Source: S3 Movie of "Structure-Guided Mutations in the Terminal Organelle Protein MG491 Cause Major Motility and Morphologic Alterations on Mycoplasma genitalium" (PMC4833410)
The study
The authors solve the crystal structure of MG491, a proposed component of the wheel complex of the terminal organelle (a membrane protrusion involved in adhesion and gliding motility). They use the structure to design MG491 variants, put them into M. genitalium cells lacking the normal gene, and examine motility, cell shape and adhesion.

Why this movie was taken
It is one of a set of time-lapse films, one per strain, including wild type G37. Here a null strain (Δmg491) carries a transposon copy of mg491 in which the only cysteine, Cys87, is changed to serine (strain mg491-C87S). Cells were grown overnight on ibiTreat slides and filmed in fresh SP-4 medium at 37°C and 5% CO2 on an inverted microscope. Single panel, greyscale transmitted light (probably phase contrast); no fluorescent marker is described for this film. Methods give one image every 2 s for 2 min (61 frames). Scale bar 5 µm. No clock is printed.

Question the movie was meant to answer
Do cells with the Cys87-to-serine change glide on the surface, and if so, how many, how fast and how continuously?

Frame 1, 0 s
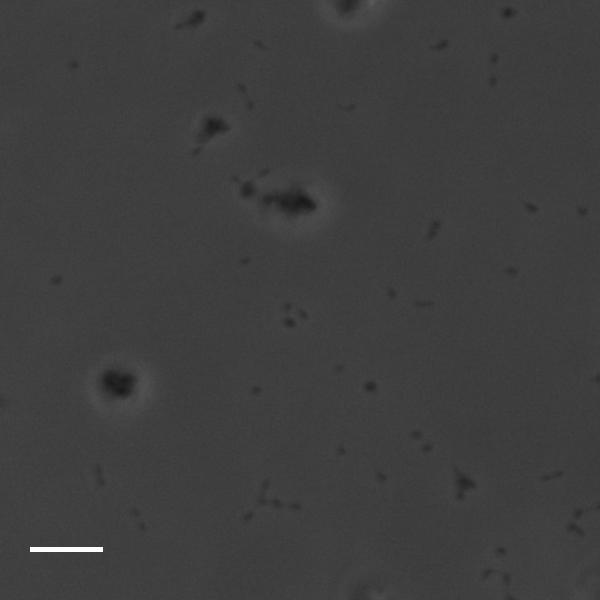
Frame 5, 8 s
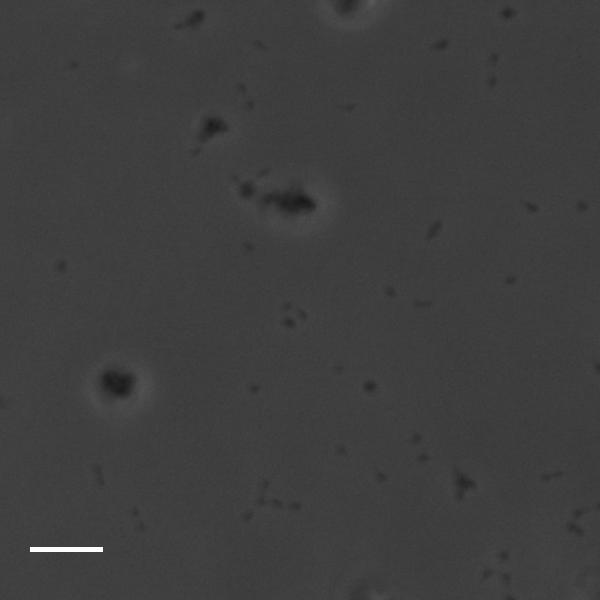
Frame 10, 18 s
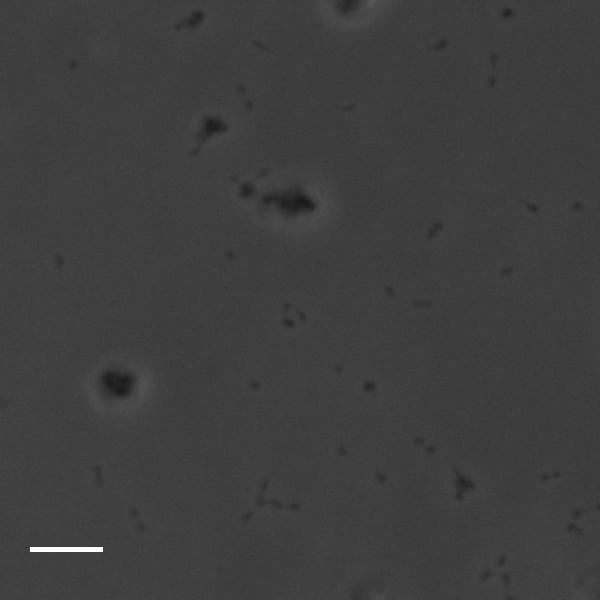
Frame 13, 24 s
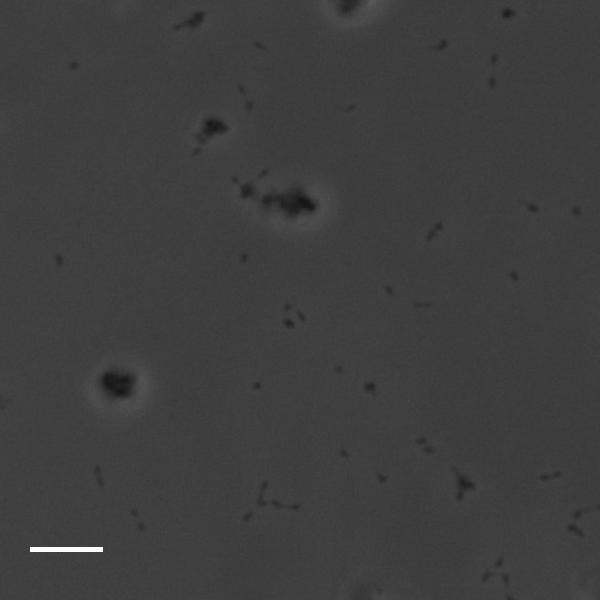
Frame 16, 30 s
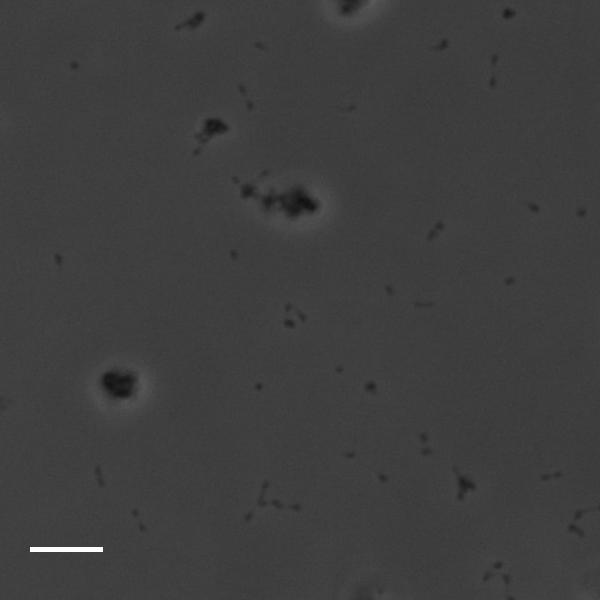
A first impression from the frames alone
The 'creeping' cell seems to trace slow clockwise loops smaller than its own body. The notes treat this cell as a weak creeper. Across the close-ups its centre does not wander. It goes round a path about 0.4-0.5 µm wide, always clockwise, completing roughly two and a half to three turns at about 40-50 s each. The clumps in the same close-ups shift by only about 0.1 µm. Inference: one end is probably pinned while the organelle pulls the other end round, or the organelle is strongly bent and its motor slow. Either way it would be a working motor producing almost no travel, which a displacement threshold would score as immotile. The positions were read by eye and are coarse, so the loop needs proper tracking.

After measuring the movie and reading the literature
A slow mutant cell circles on the spot
One Mycoplasma genitalium cell carrying the Cys87-to-serine change looks almost still but goes steadily round a clockwise loop about as wide as its blurred body; circling is common in the motile strains filmed here, and this cell is at the slow, tight end of that behaviour, for a reason (one end stuck, or just a bent organelle and a slow motor) that the movie cannot settle.

Mycoplasma genitalium glides with an organelle at one pole, and in these films many gliding cells run in circles. The first reader noticed that one apparently creeping cell of the Cys87-to-serine strain goes round in loops. For that 1 cell it is correct. Relative to attached neighbours it makes 2.64 clockwise turns in two minutes, about 45 s each, with 97% of heading steps in one direction; a second tracker agrees. Attached cells do not do this, so drift and focus are excluded. The loop is 0.32-0.50 µm across, about the blurred width of the cell (0.42 µm), and its centre shifts by about 0.12 µm.

Against my first reading: I had thought that wild-type cells made smaller loops. That was a smoothing artefact. On unsmoothed positions, 0 of 62 wild-type circlers are as tight; the tightest has radius 0.232 µm against 0.186 µm here. Among 182 circlers in five films, only 1 other is tighter and only 1 slower. The cell is therefore an extreme, but at the end of a continuous range: a F157A-F158A cell loops with radius 0.184 µm at 0.037 µm/s, and a wild-type cell with radius 0.255 µm at 0.025 µm/s. It had also been picked as odd beforehand.

The mechanism is untested. A pinned pole predicts that the long axis lies across the path. Most circlers point along it (126 of 178 with z>2); this cell points across it (z about -3; 3 of 178 below -2). But its image is almost round, and in the 37 focused frames z is only -1.3. A pivot and simple tight, slow gliding are about equally likely, and nothing in the movie proves that a motor is at work.

The idea that a working motor gives little travel fits this cell: 2.9 µm of path, 0.45 µm net. Whether the authors scored it immotile cannot be told, because no cut-off is stated. None of 41 still cells in this film turns steadily; the screen finds 86% of injected loops at radius 0.12 µm but 4% at 0.05 µm, so smaller pivots are not excluded.

The paper tabulates motile fraction, speed and rests but, in what was read and in Table 3 and Figs 5, 7 and 8, shows no loops. The literature links turning in this species to organelle geometry and has a pivoting model for M. mobile ghosts. What is left as new is one measured extreme case. A fluorescent organelle marker at higher resolution would decide whether the tip leads or sweeps.

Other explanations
Of the whole, with mechanisms exclusive:
Free tight gliding with a bent organelle and slow motor: about 43%; for, continuous tail of circlers in G37 and mutants; against, sideways axis over all frames.
One pole or the rear held, cell pivots: about 37%; for, sideways axis in both half-movies (z=-1.8, -2.1); against, z=-1.3 in focus, moving centre. Untested: where the poles are.
Two organelles pulling at an angle: about 10%; 12.5% of C87S cells have several; the image is one near-round spot, too coarse to decide.
Passive or Brownian rotation of a tethered cell: about 8%; against, more than 2.5 turns without reversal.
Drift, focus cycle or compression: about 2%; against, fixed neighbours do not loop.
Handedness as special: not supported; another C87S circler turns clockwise (2 of 6), and G37 has 30 clockwise, 32 anticlockwise.

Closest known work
PMC4923136 (opened), nearest for this species: review saying that loss of MG217 changes gliding direction in M. genitalium, probably through the organelle's angle; cites Burgos 2008 on organelle curvature (original not opened). Same: turning set by organelle geometry. Different: other gene; no in-place loop in the passages read.
PMC6068192 (opened), nearest for the mechanism: M. mobile ghosts rotate; pivoting model with leg thrust and a tethered membrane; cites Nakane & Miyata 2012 on pivoting elongated cells (not found). Different: species, detergent ghosts, about 2 Hz against about 0.02 Hz.
PMC2759538 (opened): 2-min tracks of wild-type and T192 M. genitalium, with non-motile cells as 'scattered dots'; slow mutants at 0.047 and 0.013 µm/s. Track figure not viewed.
PMC7280502, PMC11984735, PMC8191905: opened; no loop or pivoting cell in the matched passages. PMC2045215: could not be opened.
Left as new: the measured period, radius and speed of one body-sized loop in C87S.

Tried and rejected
Drift, focus and repeated frames as cause: rejected.
My own earlier claim of radius 0.10 µm loops in G37: rejected. Smoothing over 1.2 frames shrank fast loops; unsmoothed, those cells have radii 0.278 and 0.261 µm and speeds near 0.15 µm/s. Smoothed G37 speed median 0.082 is replaced by 0.12. The counts of extents <0.65 µm in a check are also replaced: unsmoothed, 1 C87S, 0 G37, 1 ΔloopL2, 1 F157A-F158A.
Special handedness: rejected.
Hidden rotation in still cells: 0 of 237, but the screen is blind below about 0.08 µm.
Rigid pole fit: not possible; cell too round.
Side note, not pursued: clockwise to anticlockwise 30:32 in G37, 27:93 in the four other motile films pooled; one film per strain, so it may be a field effect.

